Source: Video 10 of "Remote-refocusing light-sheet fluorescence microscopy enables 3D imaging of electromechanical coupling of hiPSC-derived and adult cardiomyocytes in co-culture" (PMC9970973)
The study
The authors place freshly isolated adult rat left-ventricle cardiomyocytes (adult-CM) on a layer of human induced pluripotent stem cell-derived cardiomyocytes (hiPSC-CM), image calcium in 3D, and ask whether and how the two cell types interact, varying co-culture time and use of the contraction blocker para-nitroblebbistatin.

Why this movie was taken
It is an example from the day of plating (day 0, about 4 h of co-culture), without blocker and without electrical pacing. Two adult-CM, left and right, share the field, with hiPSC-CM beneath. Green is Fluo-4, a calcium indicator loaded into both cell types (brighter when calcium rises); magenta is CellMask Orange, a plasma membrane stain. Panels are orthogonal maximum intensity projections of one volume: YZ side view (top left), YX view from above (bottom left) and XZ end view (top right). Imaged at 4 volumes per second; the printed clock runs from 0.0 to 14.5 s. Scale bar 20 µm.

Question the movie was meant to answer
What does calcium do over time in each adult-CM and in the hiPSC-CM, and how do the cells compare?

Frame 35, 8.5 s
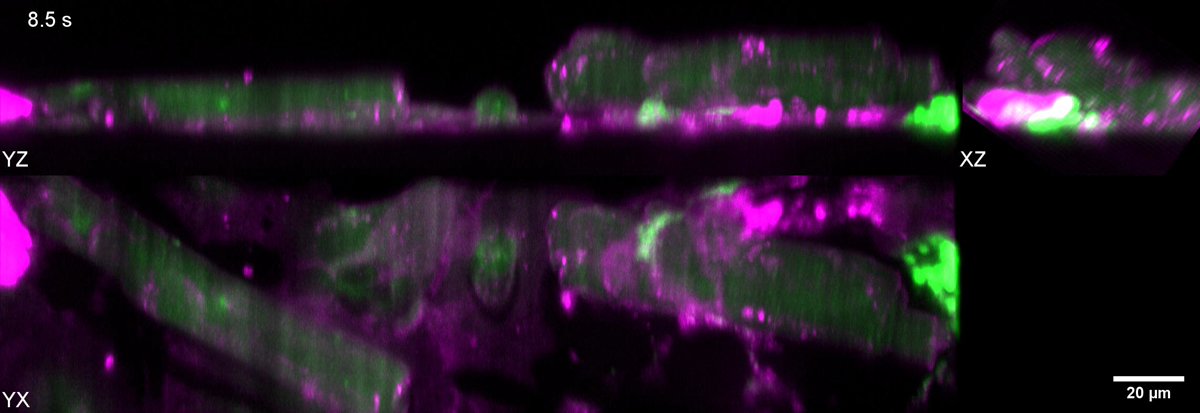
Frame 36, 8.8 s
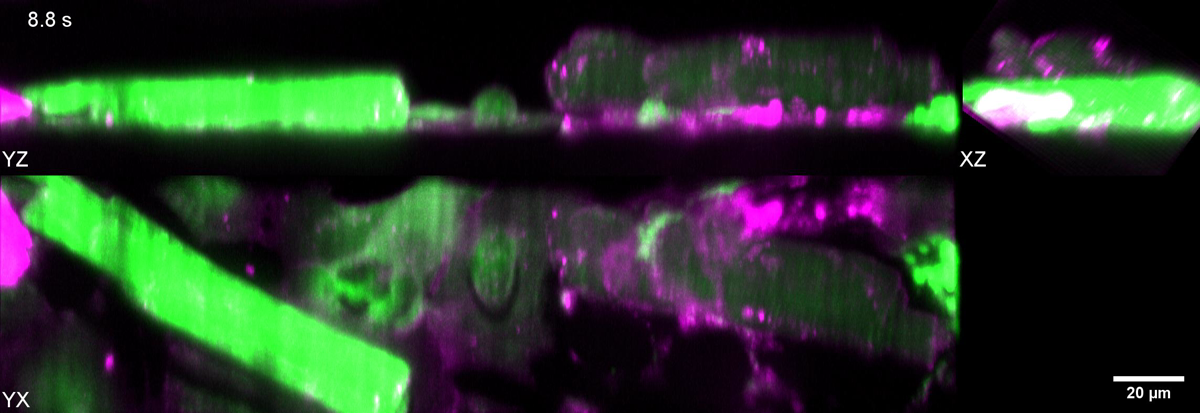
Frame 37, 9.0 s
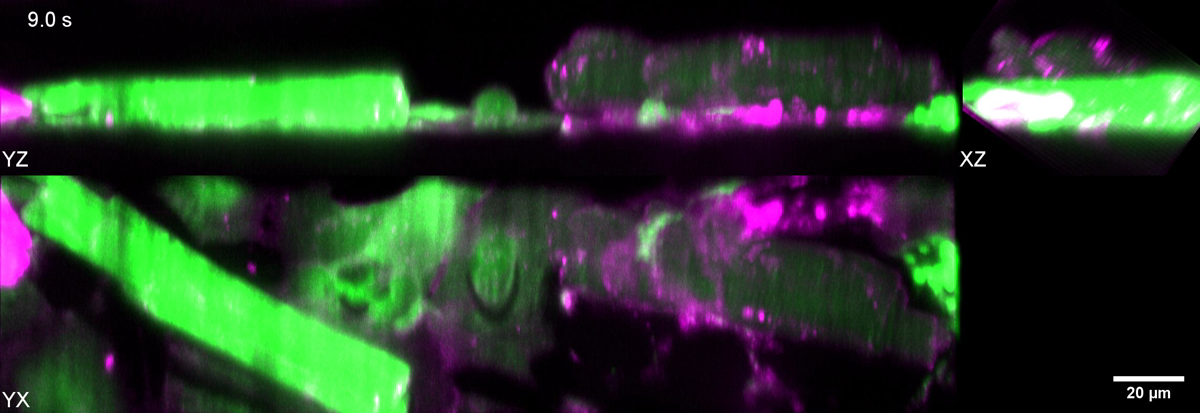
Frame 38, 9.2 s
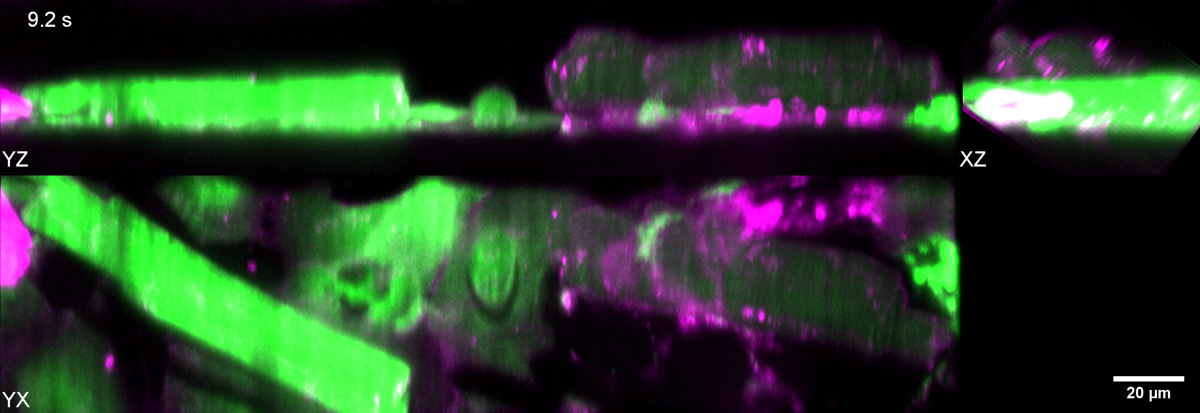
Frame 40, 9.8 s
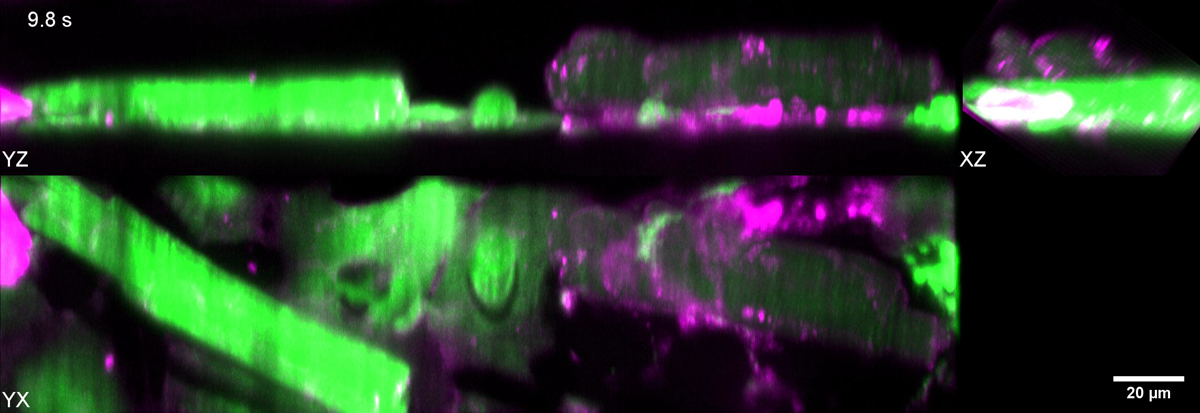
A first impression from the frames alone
Left adult fires cell-wide in the same volume the layer starts, and its calcium is up before most of the layer. Seen: at 8.5 s the rod shows only local spots. At 8.8 s its whole visible length is at or near peak, while the spread and rounded hiPSC-CM are only partly risen and peak at about 9.5 and 9.8 s. Established: waves in rat ventricular cells are too slow to fill such a length in a quarter-second, so an action potential is more likely. Inference: the two cell types share a beat only about 4 h after plating. The adult's faster calcium rise does not show that it led, because immature release machinery could delay calcium in a layer that depolarised first. Adult-to-layer drive therefore remains open alongside layer-to-adult drive.

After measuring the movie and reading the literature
Adult heart cell calcium rises faster than layer
About four hours after plating, one of two adult rat heart cells and the human stem-cell-derived heart cells around it fired once in the same quarter-second; the adult's calcium neared its peak before most of the layer's, as the paper's own plot already shows, and this does not say which cell started the beat.

What starts this shared beat cannot be tested here: the file has one event, no voltage signal and no coupling blocker. What can be tested is the order of the calcium signals.

One of the two adult rat cells and the stem-cell-derived layer around it rose once, in the same volume, about four hours after contact. At 8.5 s both are at baseline. At 8.8 s every adult region is at its peak, while 8 of 9 layer regions are at 0.25-0.54 of theirs. The ninth, a cell with dark holes, is already at 0.83-0.89, and the rounded cell peaks at 10.0 s, not 9.8 s. Most adult regions are clipped, which exaggerates their plateau, but the authors' plot shows the same order.

The microscope scans obliquely, so places in one volume are recorded up to about 190 ms apart. Used as a clock, the adult's glow at one end climbs from 0.02 to 0.82 of its next-volume value over about 26 ms of plane time. The scan direction is inferred, and a second set of columns lags by about 8 ms and is not monotonic, so I claim only a start early in that volume and a rise of tens of milliseconds. The whole rod being up within one volume fits an action potential better than a slow calcium wave.

Layer onset is known only to about a quarter-second. One layer cell sampled some 40 ms after the adult began was already about a third up, though adult glow may add to it. The layer could have begun first. Peak order therefore reflects speed of release, not leadership, as the first reader said. Slow release in hiPSC-CM is established, although this cell and the hole cell show that the layer is not uniformly slow.

On day 1, the adult peaks first in Video 4 (2 of 2 beats) and Video 8 (3 of 3 beats, clear in one of three layer regions). Video 6 speaks against a general rule: the layer leads on 3 of 3 beats and the adult is weak. Video 3, on day 0, cannot order the peaks.

The source paper already has the finding. Supplementary Figure 8 plots both traces and calls them synchronized. The Discussion calls coupling at four hours unexpected, doubts new gap junctions, raises ephaptic coupling and suggests uncouplers; the Conclusion says the layer can drive the adult. Adult-to-layer drive is not excluded, but nothing measured favours it; I rate it 0.08.

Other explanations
1. Adult drives the layer (about 0.1). For: adult calcium is first near its peak, and local spots preceded the event. Against: spots occur earlier without a beat, and a layer region about 140 um from the rod starts in the same volume. Not excluded.
2. Independent coincidence (about 0.07). For: one event in 14.5 s, and the right adult did not fire. Against: one adult and one layer event falling in the same one of 59 volumes is roughly a 2% chance, but the movie was chosen for synchrony, so this figure is only a guide. Repeated beats in Videos 4 and 8 keep the two types together, on day 1 and not day 0.
3. Calcium wave in the adult (under 0.03). Against: the whole rod is up within one volume.
4. Scan-order artefact. Real within a volume (up to about 190 ms). It does not explain the result: most layer regions were sampled alongside or after the adult's start yet kept rising for 2-5 volumes.
5. Display clipping. It exaggerates the adult plateau, but Supplementary Figure 8c shows the same order.
6. Adult glow leaking into layer regions. Possible near the rod, where it raises early layer values; not for distant regions.

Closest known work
PMC9970973 (source, opened): same event, same plot, same conclusion of synchrony at 4 h. Left as new: only a rough within-volume time for the adult's start, and the remark that peak order leaves direction open.
PMC5808345 (opened at passages): hiPSC-CM whole-cell calcium upstroke substantially slower than adult, with a 50-100 ms central-peripheral delay. Same mechanism; modelling, not co-culture.
PMC3567046 (not opened): calcium sparks in hiPSC-CM; related release immaturity.
PMC12970497 (not opened): gap junction against ephaptic coupling in adult myocyte pairs; relevant to mechanism, different cells.
Searches returned no other co-culture of adult myocytes on hiPSC-CM.

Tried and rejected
Peak frame inside the saturated adult: meaningless because clipped. Using brightness order to call a leader: rejected, because rise speeds differ. Dating layer onset from fraction against plane time: no consistent trend, and adult glow contaminates regions near the rod. Dating the adult's start more finely: rejected, because two sets of columns disagree by about 8 ms and one is not monotonic. Frame repeats or splices: none seen; frame differences are steady apart from the event. Video 4 has a one-frame flash at frame 80 in all regions, ignored as an artefact. Two of three layer regions in Video 8 drift and give no clear peak. Video 3 is too slow and out of focus for peak order. The first scan-timing script failed and was rerun.

